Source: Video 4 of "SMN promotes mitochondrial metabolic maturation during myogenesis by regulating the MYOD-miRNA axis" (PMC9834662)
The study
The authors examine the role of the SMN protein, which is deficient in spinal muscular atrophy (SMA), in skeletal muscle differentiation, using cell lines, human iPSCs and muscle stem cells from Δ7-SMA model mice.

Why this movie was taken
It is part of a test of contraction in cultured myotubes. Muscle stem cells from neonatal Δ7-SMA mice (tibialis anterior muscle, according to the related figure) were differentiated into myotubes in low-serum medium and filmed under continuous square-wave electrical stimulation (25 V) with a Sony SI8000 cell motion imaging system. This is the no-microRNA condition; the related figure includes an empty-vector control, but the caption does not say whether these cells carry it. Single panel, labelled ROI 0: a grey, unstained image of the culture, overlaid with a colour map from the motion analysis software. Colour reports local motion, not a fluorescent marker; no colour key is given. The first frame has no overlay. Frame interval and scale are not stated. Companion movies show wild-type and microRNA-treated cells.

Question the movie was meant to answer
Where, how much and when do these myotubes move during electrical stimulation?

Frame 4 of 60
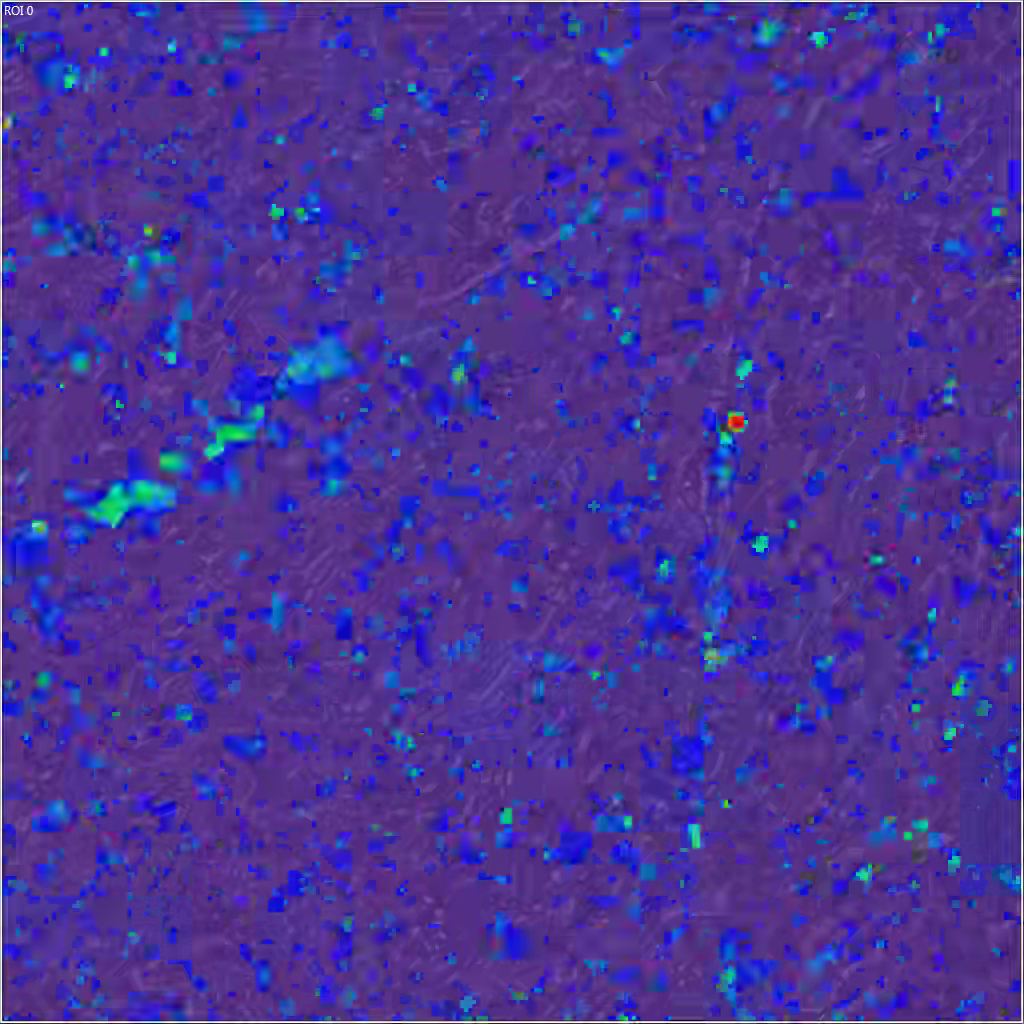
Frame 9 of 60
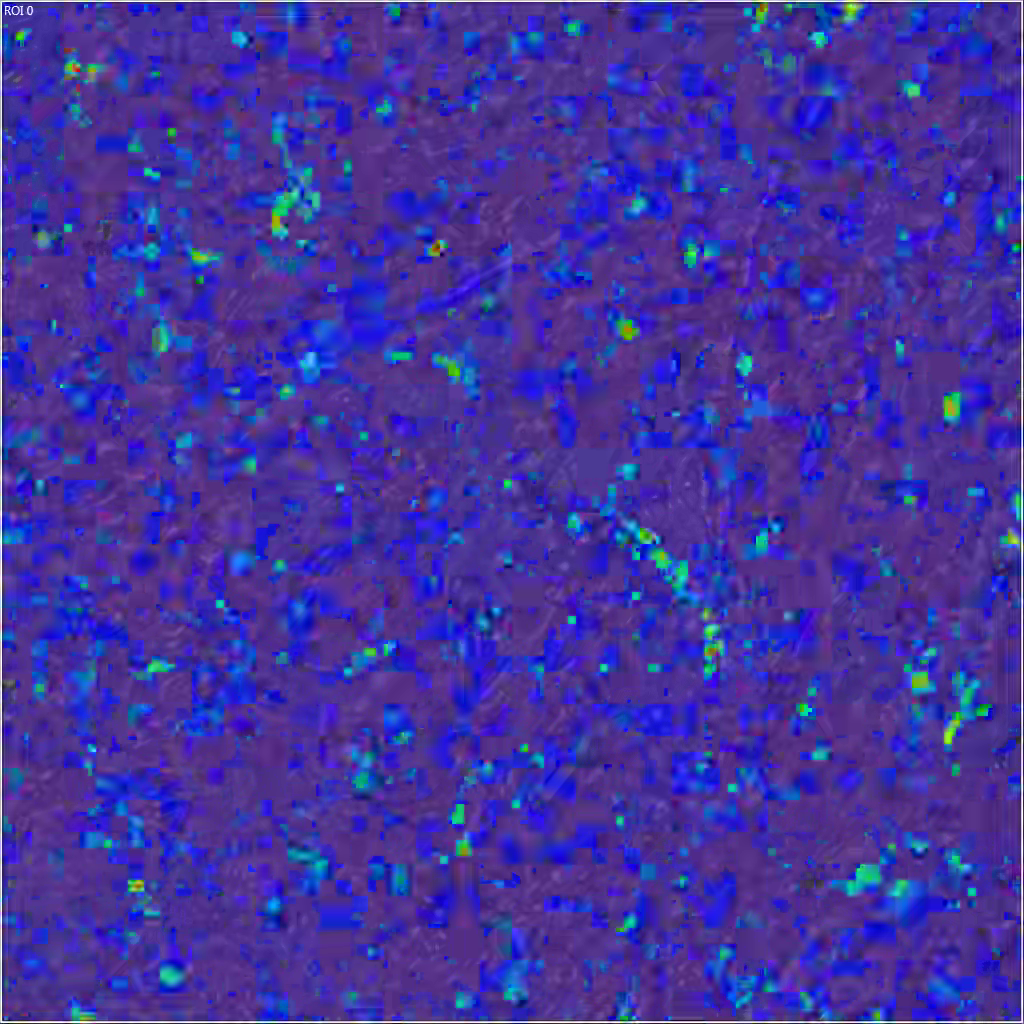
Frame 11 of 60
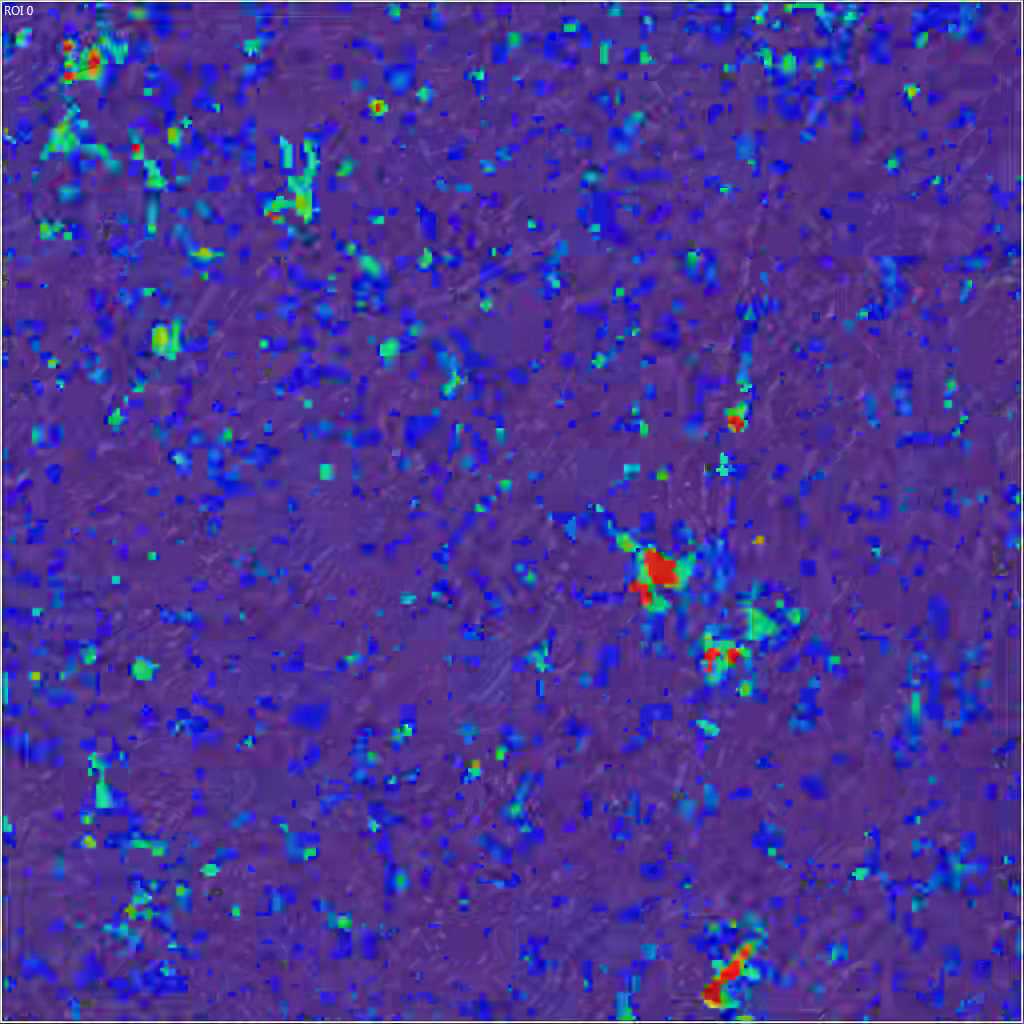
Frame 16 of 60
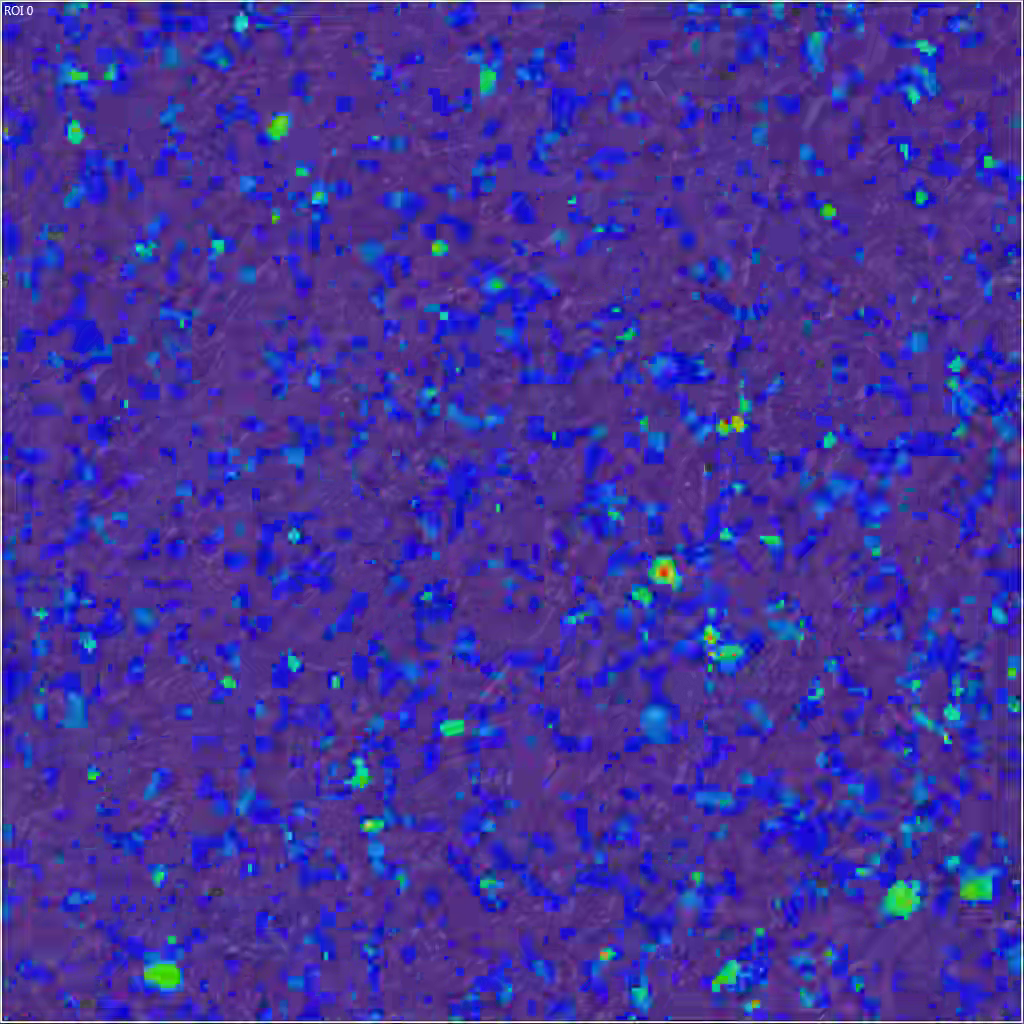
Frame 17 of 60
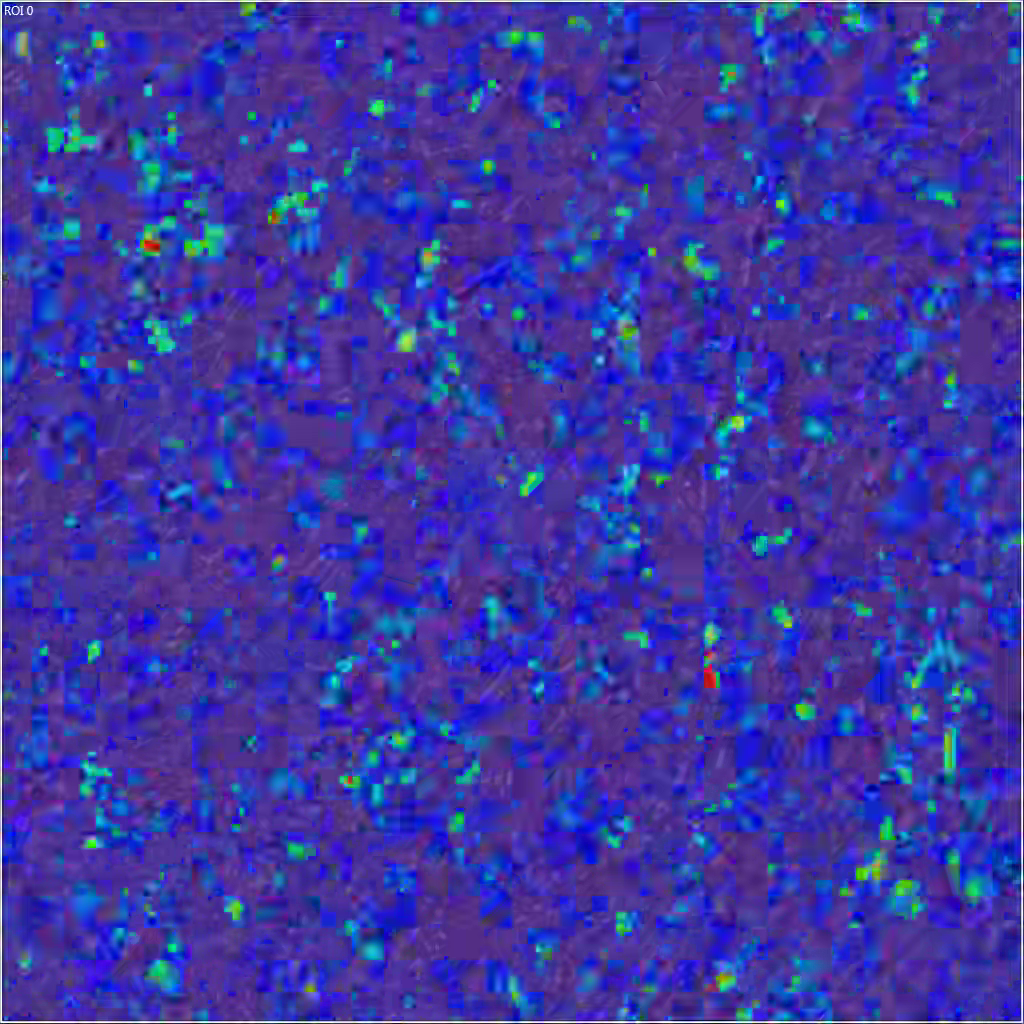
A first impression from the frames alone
Twitch patterns two events apart look nearly the same, so the strong/weak variation may come from sampling rather than from the muscle. The frames show the lower stretch weak and broken at 4 and 37, but strong with almost the same arrangement of peaks at 20 and 53. The upper chain is moderate at 52 and broken at 19, and it is much stronger only at 35. Like-looking lower bands are 33 frames apart, and the intervals alternate 16, 17, 16. Inference: the pulse period is close to 16.5 frames, so successive events are sampled about half a frame apart in phase. A brief speed peak would then be caught in alternate events and half missed in the others. On this reading each twitch could be nearly constant, and the earlier suggestion that the response varies would weaken. True mechanical or calcium alternans (strong and weak beats alternating) would give the same lower-stretch pattern and is the interesting rival. One point against simple sampling is that frame 2 should resemble frame 35 but has no upper band, although frame 2 is the first frame with an overlay. If sampling is the cause, peak brightness in one such film, and its comparison with wild type, is unreliable.

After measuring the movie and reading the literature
Alternating twitch strength comes from movie frame timing
In three of four motion-map movies stimulated muscle cells seem to twitch strongly and weakly in turn, but in the two unstained companion films that could be checked the weak-looking twitches move about as far as the strong ones, so the alternation most likely comes from how movie frames fall on each brief contraction.

What is missing comes first: no full-rate trace or changed pulse rate was available, and displacement was checked in two film pairs only.

Electrically paced myotubes in this movie seem to give strong and weak twitches in turn. In the colour maps this is real for 4 of 4 lower-stretch events: mean speed 0.053, 0.210, 0.047 and 0.212 at frames 4, 20, 37 and 53, the two strong maps correlating at 0.95. In the upper stretch three events are visible, with the middle one strong; the first, expected near frame 2, is not detectable.

The first reader suspected that a nearly constant twitch is sampled at different moments. The unstained capture of the same field (V3) allows a direct test, because position outlasts the stroke. Position rises quickly and falls back over about ten frames. At the weak frame 37 it rises by 0.98, against 0.98 and 1.14 at the strong frames, although its colour is about one-fifth. Frame 37 catches the stroke already finished; frames 20 and 53 catch it midway. V3 is strongly compressed, so its first event is lost and fine timing is approximate.

Wild-type myotubes do the same. V2 has events at frames 10, 27, 43 and 60 with speed 0.58, 0.24, 0.51 and 0.20. In their capture, V1, weak frames 27 and 60 have strokes of 1.14 and 1.13, strong frame 43 has 1.05, and frame 43 is mid-stroke whereas the weak frames are past it. So 3 of 3 usable weak-colour events have near-normal strokes. SMA gastrocnemius myotubes (V10) alternate in colour too, 0.395, 0.095, 0.397 and 0.094; their displacement was not checked.

Several measurements do not fit neatly. V6 shows no repeat, so colour alternates in 2 of 3 other maps. V10 has an unpartnered event at frame 14. The predicted brighter frame after a weak beat appears in V2 at frame 28 but not 61. Relaxation sums (0.007, 0.014, 0.013, 0.031) do not exclude alternans. The period lies near 16.5 frames but folding gives plateaus, one reaching down to 16.02.

The paper gives no frame, pulse or export rate in the passages read and does not discuss this. Its comparison uses maximal contraction velocity traces (Fig 7M, N), with no regular alternation by eye. The instrument has run at 150 Hz elsewhere, so thinning on export is plausible but inferred. In these films, single heatmaps or peak colour are a poor guide to beat strength; the published statistics are not shown to be affected. This is a display artefact, not new muscle biology.

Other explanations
Mechanical or calcium alternans (about 5%). For: strong-weak order in three films; relaxation sums are compatible; opposite parity in upper and lower stretches could be spatially discordant alternans. Against: displacement does not alternate in V3 or V1 (3 of 3 usable weak events near normal), and the same pattern with 16/17 spacing occurs in wild type. Calcium was not measured.
Random beat-to-beat variation or fatigue (about 4%). For: strokes vary by some tens of percent in V3, and Fig 7M peaks vary. Against: same-parity beats agree closely in V4 (0.210/0.212) and V10 (0.395/0.397), less so in V2 (0.58/0.51, 0.24/0.20).
Compression or display artefact (about 3%). For: V3 has 5-frame groups and frozen early blocks. Against: beat spacing is not a multiple of 5, and three motion-map files alternate.
SMA-specific alternation: not supported, since wild-type V2 shows it too (one WT film).

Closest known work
Nearest opened: PMC5754453, video contraction analysis of cardiomyocytes at 46-114 frames/s, which says a higher frame rate would give a more accurate reading and better quantify amplitude differences. Same principle; passages read describe no strong-weak pattern from a half-integer period.
PMC7511828 (opened): same SI8000 system, hiPSC cardiomyocyte sheets at 150 Hz. Makes a denser original recording plausible here; alternating snapshots are not discussed in the passages read.
PMC7494730 (opened): review of contractility assays; no text match for frame rate or sampling.
PMC10427763 (not opened, abstract only): myotube contractility by particle image velocimetry.
That sampling off the peak gives false amplitude patterns is established signal-processing knowledge. What is left is only the demonstration that these particular movies show it; no new biology. My one search for alternans in myotubes returned nothing on it.

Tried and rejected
Dating frames from Fig 7L panel times: panels could not be matched securely, so no interval in seconds is claimed. Whole-frame similarity at lag 33 in V4 is only 0.08, against 0.94 in V2 and 0.49 in V10; active areas are small in V4, so the band-limited measure was used. Event 1 in V3 (unusable) and V1 (reduced). Relaxation amplitude as a test of alternans: inconclusive. Upper-to-lower delay of 1-2 frames: seen, not pursued. V6: bright events at unrelated frames.

